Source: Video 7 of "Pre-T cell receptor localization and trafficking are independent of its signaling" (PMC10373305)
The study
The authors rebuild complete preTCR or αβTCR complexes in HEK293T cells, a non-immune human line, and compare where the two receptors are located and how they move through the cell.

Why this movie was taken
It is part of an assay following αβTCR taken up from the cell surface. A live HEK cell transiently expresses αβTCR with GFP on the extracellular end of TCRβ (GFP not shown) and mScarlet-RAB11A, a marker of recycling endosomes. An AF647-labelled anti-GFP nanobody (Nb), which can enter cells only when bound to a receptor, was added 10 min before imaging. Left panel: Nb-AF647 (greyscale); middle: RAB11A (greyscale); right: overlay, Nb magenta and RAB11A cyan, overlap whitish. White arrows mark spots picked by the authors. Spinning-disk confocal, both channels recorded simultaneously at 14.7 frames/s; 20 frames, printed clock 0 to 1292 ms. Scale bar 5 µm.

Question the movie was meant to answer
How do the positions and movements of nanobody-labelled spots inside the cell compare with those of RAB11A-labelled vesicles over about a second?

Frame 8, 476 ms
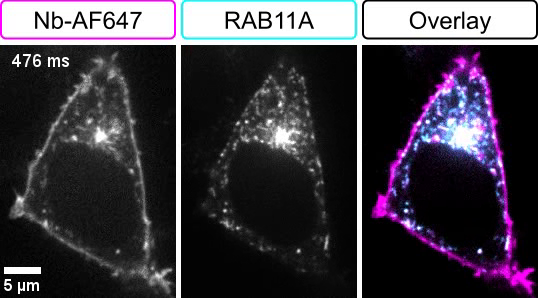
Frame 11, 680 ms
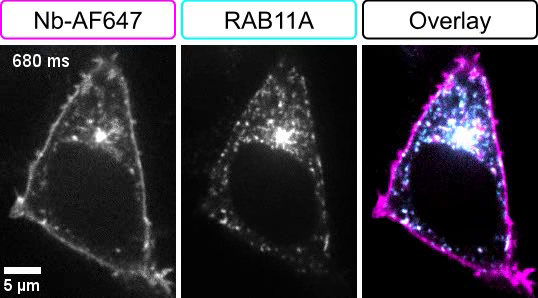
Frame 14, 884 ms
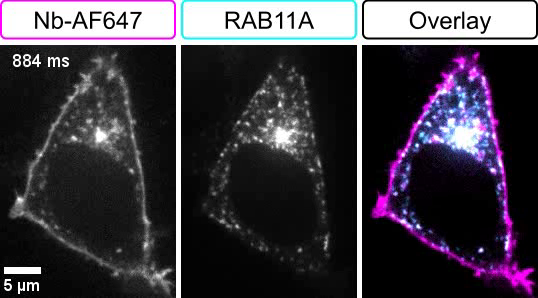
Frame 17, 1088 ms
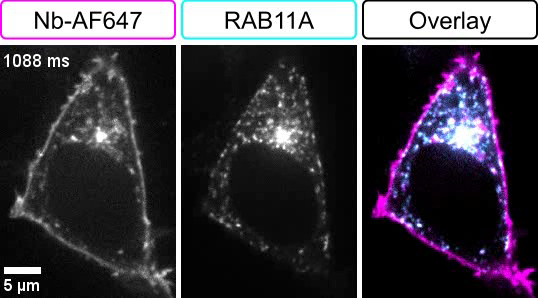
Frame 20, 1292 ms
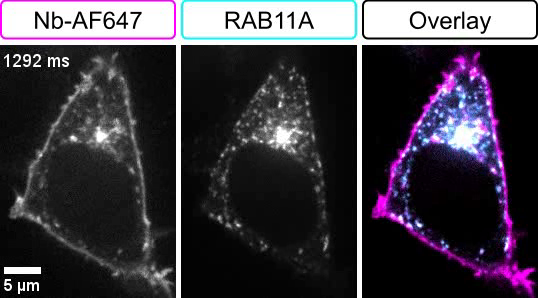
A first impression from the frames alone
Internalised receptor and RAB11A make the same steps, reversals and pauses on isolated carriers moving in different directions. Seen: the lone vesicle holds until about 340 ms, steps about 0.3 µm by 476 ms, makes smaller shifts, steps again by 1088 ms and slips back, with both labels together. The arrowed vesicle moves inward from 816 to 1088 ms, also with both labels. Established: the nanobody enters only on receptor, so its intracellular signal is receptor that has been at the surface. Inference: αβTCR taken up within 10 min rides on RAB11A carriers. Shared steps and reversals make chance overlap unlikely, but attached neighbouring vesicles or spectral leak remain possible.

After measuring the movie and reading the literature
Internalised T cell receptor moves with RAB11A vesicles
In one live human cell, three arrowed spots of T cell receptor taken up from the surface make the same small movements as spots of the recycling marker RAB11A while they can be followed, which is what the authors made the movie to show.

A T cell receptor taken up from the surface can return through recycling endosomes that carry RAB11A. This movie asks whether nanobody that entered on the αβTCR travels with RAB11A. Two limits come first: it is one cell for 1.3 seconds, and no nanobody-free or preTCR movie at this speed is available. The two other movies opened are minutes apart and lack RAB11A.

The observation holds for both named vesicles. Fitted separately in the two panels, the lone vesicle's steps correlate at 0.956, against at most 0.45 when one track is shifted in time, and the separation varies by about 20 nm. It moves 0.36 µm between 340 and 476 ms, reaches 0.71 µm by 1088 ms and slips back 0.14 µm; the early 'hold' is a wobble. The corner vesicle moves about 0.36 µm inward between 816 and 1088 ms in both channels, with step correlation 0.85. The third arrowed spot co-moves up to frame 14, then fades and cannot be followed. The cell barely drifts, and the two vesicles do not share each other's steps.

Across the cell, 29 of 81 RAB11A tracks had a close nanobody track, against 0 to 2 when the tracks were displaced, and 23 of those 29 exceeded the time-shift null; 52 RAB11A tracks had no partner.

Spectral leak is the serious rival, since the authors measured about 15% spillover. The lone vesicle survives it: with 26% of RAB11A subtracted, its step correlation is 0.92, and with 40% it is 0.87. The corner vesicle is less secure, at 0.57 against a null maximum of 0.46 with 26%, and inside its null with 40%. Cell-wide pairs fall to 15, then 6. The 26% is taken from the dimmest nanobody signal on bright RAB11A spots, in display units of unknown gain. The authors' corrected counts, low for preTCR, also argue against leak. Tethered vesicles remain possible.

The interpretation, that αβTCR taken up within about 10 minutes rides on RAB11A carriers, is supported, most firmly for the lone vesicle. Sharing one membrane is inferred; delivery to the surface is untested here.

It is the paper's own result. The legend says the arrows mark 'the colocalized movement of internalized Nb with RAB11A vesicles', and Fig. 5E-F show this cell and the counts. Work in Jurkat T cells had already placed internalised TCRζ in Rab11a endosomes within minutes. Only the step correlations are added.

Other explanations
Spectral leak of mScarlet into AF647 as the whole explanation (lone about 5%; corner and upper about 15%). For: about 15% spillover was measured, and the text does not say whether the displayed movie was corrected; subtraction removes many cell-wide pairs (29 to 15 at 0.26). Against: bright RAB11A spots reach Nb/RAB11A display ratios of 0.18-0.26 (1st-5th percentile of 623 spot detections, repeated over frames), while the lone vesicle is about 0.75 and varies 0.67-1.29; at 0.26 it keeps 70% of Nb amplitude and a step correlation of 0.92. Display gain is unknown, so 0.26 is an empirical ceiling, not a calibration; subtraction also adds noise, so lower correlations do not prove leak.
Two tethered vesicles (about 10%): not excluded. The lone vesicle's 57 nm y offset is no larger than the spot-to-spot scatter, so it does not decide.
Chance overlap (<1% for lone and corner) and cell or stage drift (<1%): against them are the nulls and displaced tracks and the drift and cross-vesicle tests.

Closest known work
Nearest: PMC10373305 (source, opened): same movie and same claim; what is left is only the step correlation and leak sensitivity for one cell.
PMC6763463 (opened at passages): activated Jurkat T cells; TCRζ sorted into Rab11a endosomes with half-maximal time about 187 s; 26.7% of TCRζ vesicles leaving the centre contain Rab11a and 80% of TCRζ-GFP fusion events involve Rab11a. Same: TCR on Rab11a carriers. Differs: activated T cells, TCRζ label, TIRF or two-photon, proximity measure.
PMC5913236 (opened at passages): internalised TCRζ enters a mobile flotillin-marked network. Same: moving internalised TCR. Differs: marker and activation.
PMC4571095 (search result opening only): Rab11 and transferrin-receptor recycling vesicles; general precedent.

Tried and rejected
Drift and chance were tested and rejected. Leak was rejected as sufficient for the lone vesicle but only less likely for the corner and upper spots. The 57 nm offset as real sub-vesicle separation was dropped. The rise in Nb/RAB11A ratio at frames 11 and 18-19 as RAB11A shedding was dropped: both channels dim together and the ratio returns to 0.79 by frame 20. Frames 1-2 were left out of later tests because their separation differs, possibly compression. One script failed on an argument and was rerun.

